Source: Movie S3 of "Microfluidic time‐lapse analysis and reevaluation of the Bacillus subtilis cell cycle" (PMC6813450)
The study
The authors follow growth, septation and chromosome replication in single Bacillus subtilis cells over generations, in straight channels moulded into an agarose pad supplied with flowing medium, at two growth rates.

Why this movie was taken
It shows strain sL099, carrying both a membrane and a terminus marker, in slow-growth medium (SM) at 32°C. Four strips show the same channel, top to bottom: phase contrast (grey); WALP23-mGFP, a general membrane label (green); TetR-mCherry bound to a tetO array near the replication terminus (red foci); and, by its appearance and Figure 6a, the processed image with membrane outlines (green) and terminus spots (magenta). Cells at the channel exit can be washed away by the flow. Images are 2 min apart; the printed clock runs from 0 to 320 min. No scale bar is visible in the frames supplied.

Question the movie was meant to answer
How do the cells, their membranes and their terminus foci behave over time in the channel?

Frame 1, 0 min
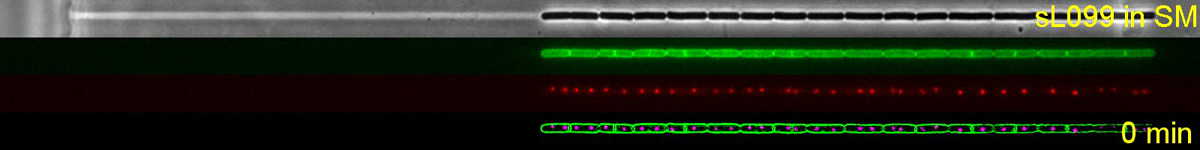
A single file of Bacillus subtilis rods is growing in a narrow agarose channel, where flowing medium keeps them fed. Each rod lengthens by inserting wall along its sides. It copies its circular chromosome from the origin in both directions to the terminus, then builds a cross-wall at mid-cell, where FtsZ is known to guide division. In this species, daughters often stay joined after the septum closes, until autolysins split the shared wall, so septation and visible separation are distinct events. WALP23-mGFP marks the membrane and therefore reveals septa. TetR-mCherry marks the terminus region, so one focus becoming two reports that this late-replicating region has been copied and its copies have moved apart. The movie can thus relate terminus duplication to septation over generations of slow growth.

At the start, the cells form one continuous row, with a long empty stretch of channel still ahead of one end. Membrane bands cross the row, some within units that look undivided in phase contrast, which suggests septa completed before separation. About 35 terminus foci run along the row, many regularly spaced and some in close pairs, as expected of cells at different cycle stages. Signals weaken toward the opposite end, possibly through focus or illumination, so foci there are harder to count. Growth itself cannot yet be judged.

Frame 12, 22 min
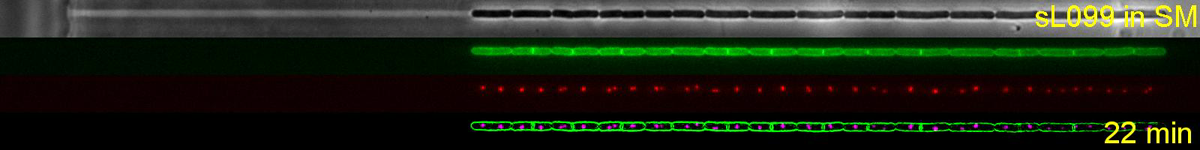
The cells are growing along their length, and because the channel confines them in single file, their combined elongation drives the row steadily into the empty stretch and also pushes it outward at the opposite end. That outer end is evidently the exit: the row there extends, then abruptly shortens by about 4 min and again between 12 and 14 min. A terminal cell bends out of line just before the second loss, so cells are probably being swept off by flow. Between losses, from 4 to 12 and 14 to 22 min, the row lengthens by about 13% each time, implying a mass doubling time of roughly 45 min.

The innermost unit at 0 min, already crossed by a membrane band, appears as two rods by 4 min, supporting septation before visible separation. Among the inner cells, a few single terminus foci appear to become close pairs by 18–22 min, suggesting that the terminus has been copied and its copies are just separating.

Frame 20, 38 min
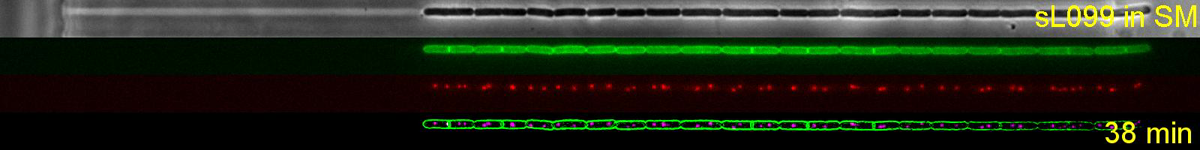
The cells keep elongating steadily while the chromosome cycle runs on a separate clock in each compartment. The innermost rod shows this best. By 28 min a WALP23 septum divides it, yet in phase contrast it is still one unit at 38 min, so its two daughters remain attached. Within the inner daughter, a single terminus focus broadens by 28 min, is a pair by 30 min and then spreads apart, one copy ending near the septum. In its sister, the focus is elongated at 30–32 min but a clear pair only by 38 min. Each daughter thus appears to finish copying its terminus before the pair visibly separates, and sisters can differ by several minutes.

Row length rises about 10% over 24–30 and again over 32–38 min, fitting the earlier doubling estimate. Cells are lost at the exit by 24 and 32 min; the second loss follows a membrane gap seen at 28–30 min, probably completed separation that let flow carry off the outer cells.

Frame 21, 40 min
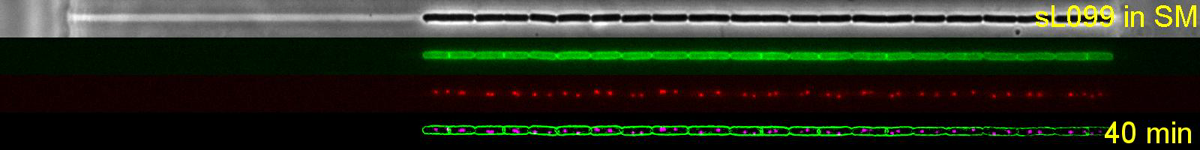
The main change is at the exit, where the row loses its end unit. At 38 min this outermost unit tips slightly out of line, a WALP23 septum already crossing it; by 40 min the row is about 5% shorter at that end, while its innermost pole has barely moved. Growth at the earlier rate should have added about 3%, so the missing length matches that septate unit. A still-attached sister pair therefore left together, probably carried off by flow once it projected beyond the channel's support. The shortening reflects loss, not slower growth, although this single interval cannot confirm the growth rate.

The innermost sisters remain a single unit in phase contrast despite the WALP23 septum between them, so their shared wall has stayed unsplit for at least 12 min since that septum was first noted. The inner sister keeps two separate terminus foci, but the other's newly resolved pair has drawn back into one broad focus, so freshly separated copies can come together again. Cell boundaries elsewhere look crisper, probably from refocusing, so I would not count them as new separations.

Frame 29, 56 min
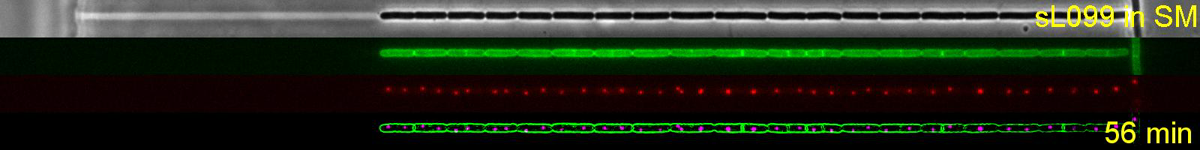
The two innermost sisters finally part, showing how long autolytic wall splitting can lag behind septum formation. They still form one unit in phase contrast at 50 min, but by 54 min a notch divides them, about 25 min after their WALP23 septum was first noted. The new poles are probably being exposed as autolysins cut the shared wall. Their combined length grows nearly 30% from 40 to 56 min, consistent with the 45-min doubling estimate.

The innermost cell's terminus copies draw together at 42 min, then spread to its quarter positions by 54 min, so the earlier copy near the septum had not reached a final position. Its sister's copies reach similar sites, the centres of the prospective daughters. No new septum is visible in either cell, so terminus segregation precedes the next septation here.

Flow removes outer cells between 46 and 48 min, and more are lost by 54 min. A cell of uncertain origin then lies across the exit.

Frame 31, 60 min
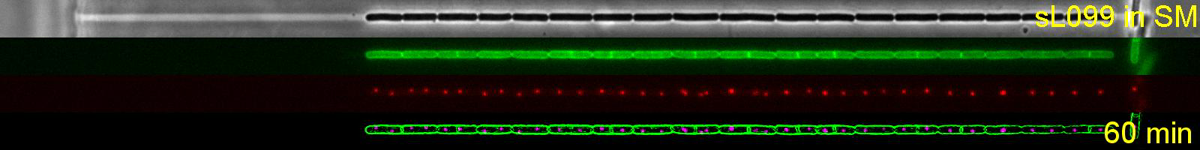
The outermost cells leave as a still-attached sister pair, showing what the flow can remove in one step. At 56 min a WALP23 septum already crosses the last unit in the row. By 58 min a clear gap has opened behind this unit, so it has detached from its inner neighbour, yet its two halves are still joined at the septum, with one terminus focus in each. By 60 min the pair has left the row. Its outer half had been projecting beyond the exit, tilted slightly, so flow probably pulled it free. The cells lying across the exit change between frames and could include this pair or others passing by.

Leaving the lost pair out, the remaining row lengthens by about 3% in each 2-min interval, so loss at the exit does not slow growth. The innermost cell keeps its two terminus copies near the quarter positions with no clear septum between them, so they seem to have settled there before the next division.

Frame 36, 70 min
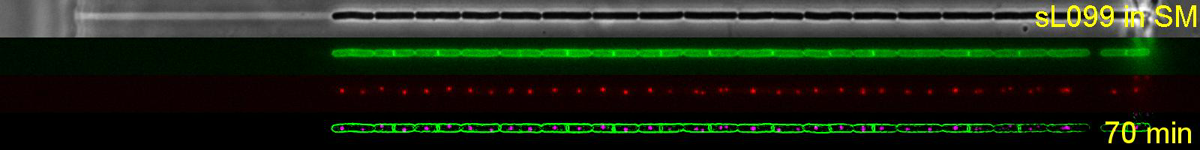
The two innermost sisters are now out of step at septation. The innermost cell keeps its terminus copies near the quarter positions, and their spacing widens roughly in proportion as it elongates, but only a very faint WALP23 trace, hard to tell from background, lies between them from about 66 min. In its sister, a WALP23 band appears at mid-cell by 62–64 min and is strong by 68–70, with one terminus focus on either side, although phase contrast still shows one unit. That is about 26 min after the sister's terminus pair appeared. The innermost cell's copies had separated earlier (about 30 min, versus 38 in the sister), so completed terminus duplication alone does not seem to set when a cell septates; size or FtsZ assembly could add the delay.

The row lengthens by about 3% per 2 min until 66 min, when the outermost cells project and tilt beyond the exit. By 68 min they are gone, probably pulled off by flow. At 70 min a gap isolates another end unit holding two foci, likely again an attached pair. Its detachment suggests that the older wall behind it split before its own septum.

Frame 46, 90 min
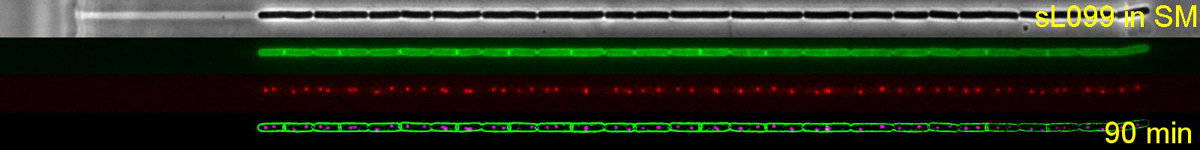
The innermost cell completes its delayed septum, then both of its daughters duplicate their termini almost at once. The faint WALP23 trace at its mid-cell becomes a clear band by 78 min, about 14 min after its sister's and nearly 50 min after its own terminus pair formed. By 86 min the innermost daughter's single TetR focus has become a close pair, and its neighbour's follows by 88 min; at 90 min one of the sister's daughters is also paired and the other's focus is stretched. Septation thus occurs late relative to terminus duplication here, nearly overlapping the next duplication. In the sister, which septated earlier, that next duplication took about 25 min, so the interval is not fixed. Both parent rods remain single units in phase contrast, so the daughters are advancing through another chromosome cycle while still joined by unsplit walls.

The row lengthens about 6% over both 70–74 and 86–90 min, fitting the earlier doubling estimate. The isolated end pair is gone by 74 min. More cells leave by 84 and 86 min, the last after an outer cell pivots at its junction, probably bent by flow.

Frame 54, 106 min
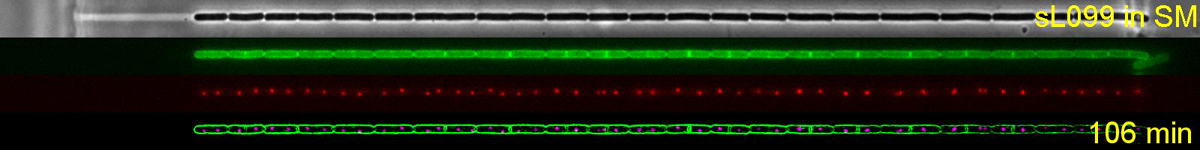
The older septa are now being split, while the daughters move toward the next division. The innermost pair parts first: a notch appears in phase contrast by 94–96 min, and the two rods hinge at their junction by 98–100 min. That is under 20 min after their septum was clear, against about 25 min a generation earlier. The adjoining sister pair, with a septum about 14 min older, looks divided only by 102–104 min, nearly 40 min after its septum appeared, so autolytic splitting does not seem to follow a fixed delay after septation.

In the innermost cell, the terminus pair merges at 92–94 min, re-forms by 96, spreads at 98, draws back until 104, then reaches the quarter positions at 106. The copies probably remain mobile or loosely held together before settling. Its neighbour's copies are also at quarter positions, with a faint WALP23 spot between them at 104–106 min, possibly a nascent septum.

Between losses, the row still lengthens about 3% per 2 min. Projecting outer cells bend at 92 and 100 min and are gone by 94 and 102, probably taken by flow.

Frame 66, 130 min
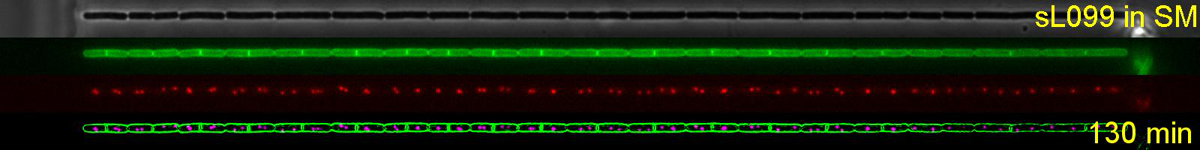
The two innermost rods repeat the same order of events, again out of step. In the second rod, the nascent WALP23 spot becomes a clear septum by about 110 min. The innermost rod holds its terminus copies at the quarter positions until a faint band appears at 122 min and becomes clear over 126–130, about 40 min after its TetR focus first split. It has lengthened only about a third since 106 min, against nearly 40% in its neighbour, yet both septate at lengths within about 10% of each other, so size could contribute to the delay.

The next terminus duplication follows within some 16 min of septation in the second rod, where both daughters show pairs by 126 min; in the innermost rod's outer daughter the focus is stretching by 130. The second rod also divides in phase contrast by 126 min, only about 15 min after its septum was clear, while the innermost remains joined.

Growth has driven the row almost to the inner boundary of the channel, so the empty stretch is used up. Losses at the exit continue.

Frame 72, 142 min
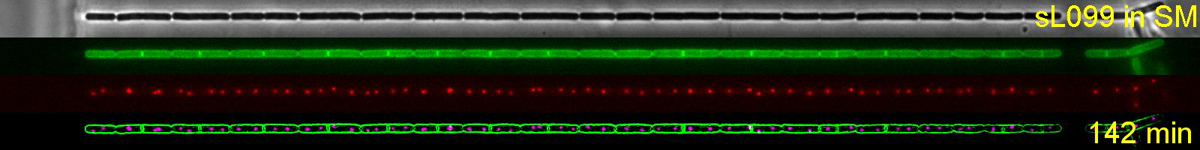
The cells at the inner end are now being lost too, so this boundary is a second mouth of the channel. Growth pushes the innermost rod past it by 132–134 min, and at 136 the whole rod is missing. Its two daughters, still joined at their WALP23 septum, left together. The outer daughter's terminus copies had separated by 132, but the inner daughter's focus was still one broad spot at 134. The next rod, already split from its sister and carrying no septum of its own, is gone at 142, while the sister remains. Wall splitting thus probably sets which cells leave together; flow or slippage beyond the channel probably removes them.

The surviving cells keep advancing inward at an even pace, and between losses the row still lengthens about 3% per 2 min. The current innermost rod, an outer daughter of the former second rod, carries two terminus foci not yet at its quarter positions.

At the outer end, cells bend out by 136 and are gone by 138; another group is detached at 142.

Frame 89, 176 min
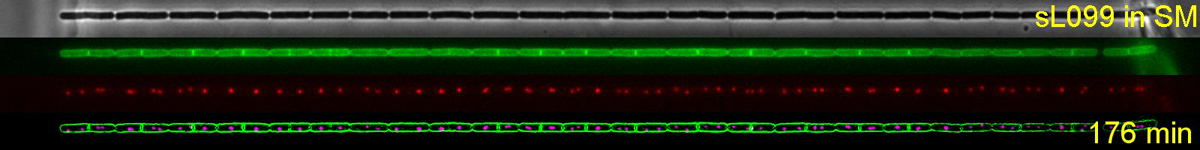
The channel now sheds cells at both ends, so growth is matched by loss and no cell keeps its place. The innermost rod of 142 min is gone by 146, and the septate unit behind it projects, bends at the channel boundary by 154 and is missing by 158. At 164 a gap has opened behind the next two septate rods, and both are gone by 170. Splitting of the shared walls probably releases these groups, and flow then removes them. Outer cells are also lost repeatedly, and another outer unit is detached at 176.

The rods that become innermost repeat the cycle, but sisters can be far out of step. In the unit lost after 156, the outer daughter's terminus is a pair by 144 and spreads steadily. Its sister's focus splits only slightly at 144 and 154 and is one spot again at 156, so its copies, if made, never settle apart before it leaves. In the current innermost unit, each daughter has one focus at 170 and a pair at 176, more widely spread in the inner one, while the WALP23 septum still joins them. This unit lengthens about 20% from 164 to 176, although the row as a whole now gains slightly less than at the start, nearer 2.7% per 2 min.

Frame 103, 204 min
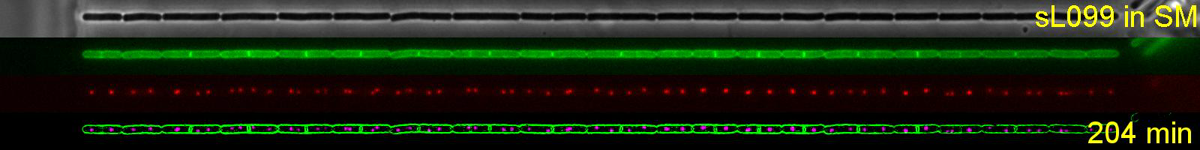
The channel is now close to a steady balance, with growth pushing septate rods out at both ends. Three successive innermost units advance past the channel boundary and vanish by 180, 192 and 204 min. Each still carries a WALP23 septum, so sisters leave together; the last tilts at 200 min before it goes, fitting removal by flow. Outwardly, the detached unit is gone by 178 min, a second is isolated at 182 and gone by 184, and further losses by 190, 194, 200 and 204 keep the row's end near the same place although cells keep elongating.

The unit that ends up innermost shows the cycle is unchanged. At 176 min it has a clear septum and one terminus focus per daughter. The inner daughter's focus is stretched at 178 and a close pair by 180 min, and its sister's is a pair by 182. The sisters look divided in phase contrast by 192–194, nearly 20 min after 176 and so longer after septation. At 204 their terminus copies lie near the quarter positions, with a faint WALP23 band already between those of the innermost rod. Their combined length rises about 50% in 28 min, a doubling of 45–50 min.

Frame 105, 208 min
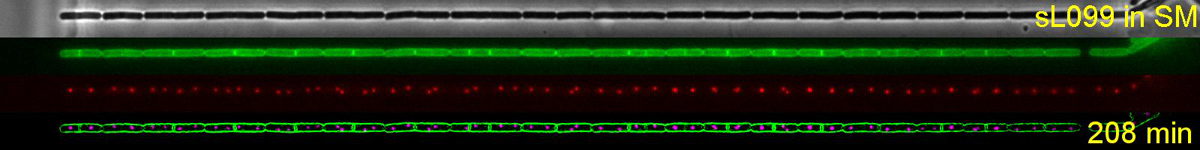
The innermost rod is now septating. Its terminus copies sit on either side of mid-cell, and the faint WALP23 band already between them at 204 min sharpens at 206 and is clear at 208. Phase contrast still shows one rod, so its daughters remain joined. This is about 28 min after its terminus focus became a close pair, against roughly 40–50 min in two earlier innermost cells. The delay from terminus duplication to septation therefore varies, perhaps because cells reach division size or assemble FtsZ at different times. The neighbouring sister has no equally clear septum yet.

The row lengthens just under 3% between 204 and 206 min. Growth pushes the innermost rod across the channel boundary, where earlier units were lost. Outwardly, a gap opens by 208 behind an end group, and its last rod apparently bends aside at the exit, though it could be a passing cell. Completed wall splitting probably freed this group, with flow then pulling it away.

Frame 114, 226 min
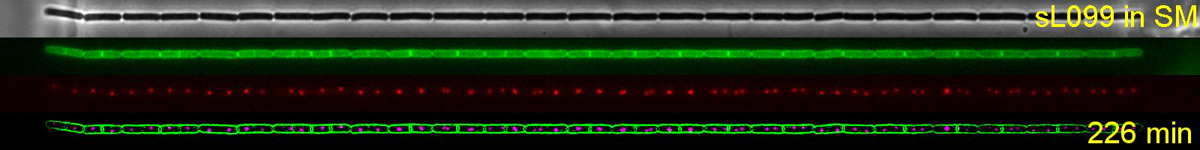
Growth keeps feeding both ends, and wall splitting apparently decides which cells leave together. The innermost septate rod is gone by 210 min, carrying both joined daughters. Its sister becomes innermost, with a terminus focus in each half and a WALP23 band faint between them at 210–214 and clear by 216. A membrane gap behind this rod at 216 suggests its older wall has split, and it is missing by 218. A cell lying across the channel mouth at 220–222 may be from this unit or a passing one.

The next sister rods are again out of step: the outer one has a mid-cell septum by 218 min, while the innermost has two separated terminus copies but only a faint band by 222–224. By 226 the innermost rod tilts at their junction, probably bent by flow where support ends.

Outwardly, the growing row closes up behind the end group detached at 208 before that group disappears by 214. More cells go by 218 and 222, yet between losses the row still lengthens between 2.5 and 3% per 2 min.

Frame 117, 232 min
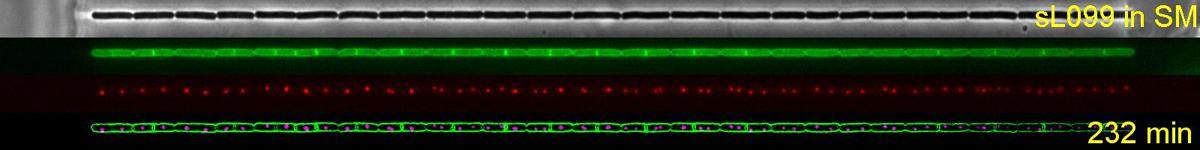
The two innermost sister rods leave within one interval, taking about four compartments. At 226 min a faint WALP23 band already lies between the projecting rod's two terminus foci, so it was beginning to septate behind its sister. Its outer half then blurs out of the focal plane at 228 and stays blurred at 230, although the rod has swung back toward the channel axis. The sisters' junction therefore acts as a flexible hinge that still holds. By 232 both are gone, probably because flow dragged off the joined pair once the wall behind it had split.

The rod exposed as innermost lengthens about 8% over the 6 min, a doubling of some 50 min or slightly more. It has one terminus focus in each half but no clear septum, whereas the rod behind it has a mid-cell band.

At the exit, the end cells tilt at 228, stand apart behind a gap at 230 and are gone by 232. The remaining row still gains about 2.6% per 2 min.

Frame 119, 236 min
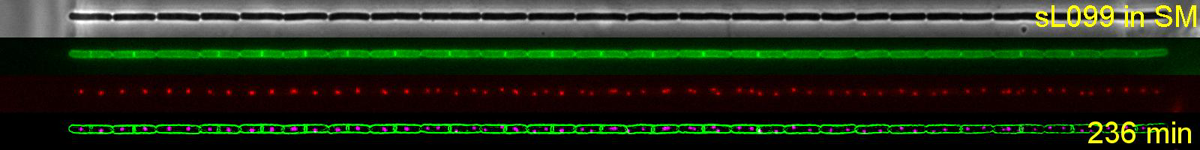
With no cells lost at either end, elongation along the whole file is seen almost on its own. The row lengthens by nearly 3% in each 2-min interval, adding about 5% in total, a doubling of about 52 min and so slightly slower than at the start. Both ends move outward, so the confined cells push against one another in both directions from a point of little movement within the row. The intact junctions evidently hold for now.

The innermost rod is entering septation while its outer pole crosses the channel boundary. A very faint WALP23 trace, already present at mid-cell at 232 min, becomes a small spot at 234 and a faint band by 236, probably membrane growing inward. Phase contrast still shows one rod. Its terminus copies stay near the quarter positions, and their spacing barely changes although the rod lengthens about 5%. This again places septation after terminus segregation. The rod behind it already has a strong mid-cell septum, so the neighbours remain out of step.

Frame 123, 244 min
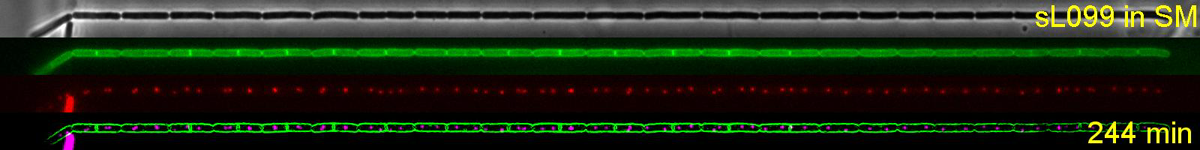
The innermost rod finishes its septum and begins separating its daughters' termini almost immediately. Its faint WALP23 band is a clear septum by 238 min, while each half still has one TetR focus. By 240 the outer daughter's focus is two-lobed and the inner one's broad; the inner focus is a distinct pair by 242. The rod behind had its septum by 232, yet kept one focus per half until 242, with both foci stretching at 244. Septation therefore does not set a fixed countdown to terminus separation.

As growth pushes the innermost rod out, it tilts at 242 and swings aside at 244, still attached. It pivots at the older junction, not the new septum, probably bent by flow. A cell with intense, diffuse mCherry but no matching WALP23 signal now lies beside it, probably a stray or damaged cell, obscuring nearby foci.

At the exit, terminal cells are gone by 238. The remaining row then lengthens about 8% by 244, implying a doubling nearer 50 min.

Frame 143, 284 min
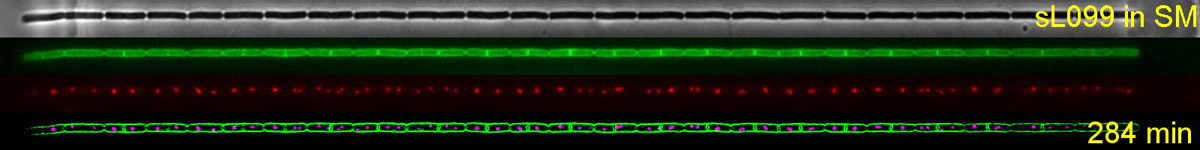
Elongation keeps pushing septate units out at the inner end. The unit that swung aside at 244 min is gone by 248, and successors are lost by 252, 260 and 272, probably to flow. The rod exposed at 248 soon has a TetR pair on each side of its WALP23 septum, so its terminus copies separated while the sisters were joined. Synchrony is looser in the unit exposed at 260: its inner daughter has a pair, whereas the outer's focus is at most broadening by 270.

Wall splitting is also visible within supported cells. A septate rod three units in kinks at mid-cell by 270 and is two rods by 274; the septum probably becomes a hinge as autolysins cut it. The last innermost unit narrows at its junction by 284, with terminus copies well apart in both sisters but no clear new septum.

Growth has slowed modestly. Between losses the row gains about 2.4% per 2 min, a doubling of 55–60 min against about 46 in the first 50 min. The last innermost unit lengthens only about 16% from 270 to 284, though its outer half tilts out of focus. The cause is not visible; medium, temperature or the cells' own physiology could change.

Outwardly, a group detached at 270 is gone by 274, and more cells are lost by 280.

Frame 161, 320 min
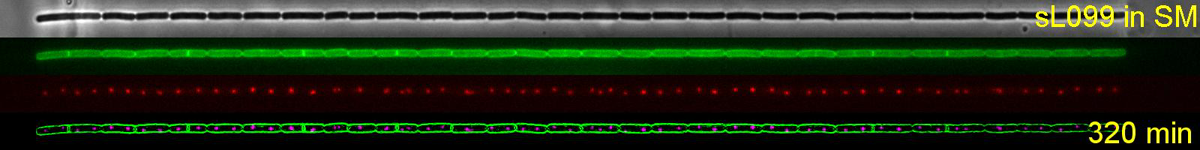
The channel ends the movie in balance, still shedding cells at both ends while the survivors keep cycling. At the inner end, innermost units vanish by 288, 296, 302 and 312 min, each crossed by a septum or junction, so joined sisters leave together. A rod lies at right angles across the mouth at 312–314, perhaps the last lost unit folded at its junction, or a passing cell. Outer losses continue, including a tilted end rod gone by 300.

The unit innermost at 320 is already septate by 302. One daughter has a close terminus pair then, and both have two copies near their quarter positions by 320, while the sisters remain joined. It lengthens nearly 30% in those 18 min. The septate rod behind it divides in phase contrast by 312–314, at least 24 min after its septum was clear. Thus, to the end, terminus segregation proceeds before wall splitting. Growth continues but stays slower than at the start: between losses the row gains about 2.5% per 2 min, a doubling of about 56 min.

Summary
In this channel, *B. subtilis* rods grow along their length, segregate duplicated termini, septate, and only later split the shared wall. Growth continues throughout but slows modestly: the row's doubling time lengthens from about 46 min in the first 50 min to about 52 min in mid-movie and 55–60 min after 250 min. In the tracked inner cells, one TetR focus became a close pair, whose copies usually spread to the quarter positions. A clear WALP23 septum formed between them about 22–48 min after the pair appeared. The next terminus pairs followed from about 4 to 25 min after septation, as at 78–92 and 238–242 min, while daughters still shared a wall. Visible splitting took from about 15 to nearly 40 min after the septum appeared.

Elongation pushed the row into empty channel until about 132 min. Cells were lost at the outer end from the first minutes and at the inner end, which proved open, from 136 min. Joined sisters often left together, probably released by splitting of older walls and removed by flow. Growth and loss then roughly balanced.

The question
The movie answers this partly. It clearly shows rods growing in file, septa forming before visible separation, and terminus foci duplicating and spreading before the septum between them appears. The best evidence is the innermost cells at 22–56, 62–130, 176–208 and 232–244 min; 136–142 and 226–232 min show the losses. It does not establish the timing of the whole cycle. Most close tracking came from the inner end, where lineages were eventually lost; 2-min sampling and weak or blurred signals make septum and pair onset approximate. Without an origin or replisome marker, focus splitting shows terminus separation, not the moment replication ends. The movie also gives no reason for the slower late growth.

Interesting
First, the delay from terminus pairing to septation varied from about 22 to 48 min, even between sisters, while two neighbours septated at lengths within about 10%. Size or FtsZ assembly may set septation more than terminus duplication does. Confidence is moderate for the variation and low for the cause; measuring length across many lineages with an FtsZ reporter would test it.

Second, terminus pairs sometimes came together again before spreading (40–42 and 92–94 min), and one focus split slightly and rejoined (144–156 min). The copies may stay mobile or be loosely linked, as closely apposed sister termini seem to be early in sporulation (PMC7515245), or the TetR-bound array may hold them together. Confidence is low at this resolution; faster imaging, another terminus tag, weakened TetR binding and topoisomerase IV depletion would help.

Third, wall splitting lagged septation variably, and joined rods pivoted at junctions (98–100, 228, 270 min). Local autolysin activity or bending may set release. Confidence is high for the lag and low for the cause; varying flow in *lytF* and *lytE* mutants would separate these.

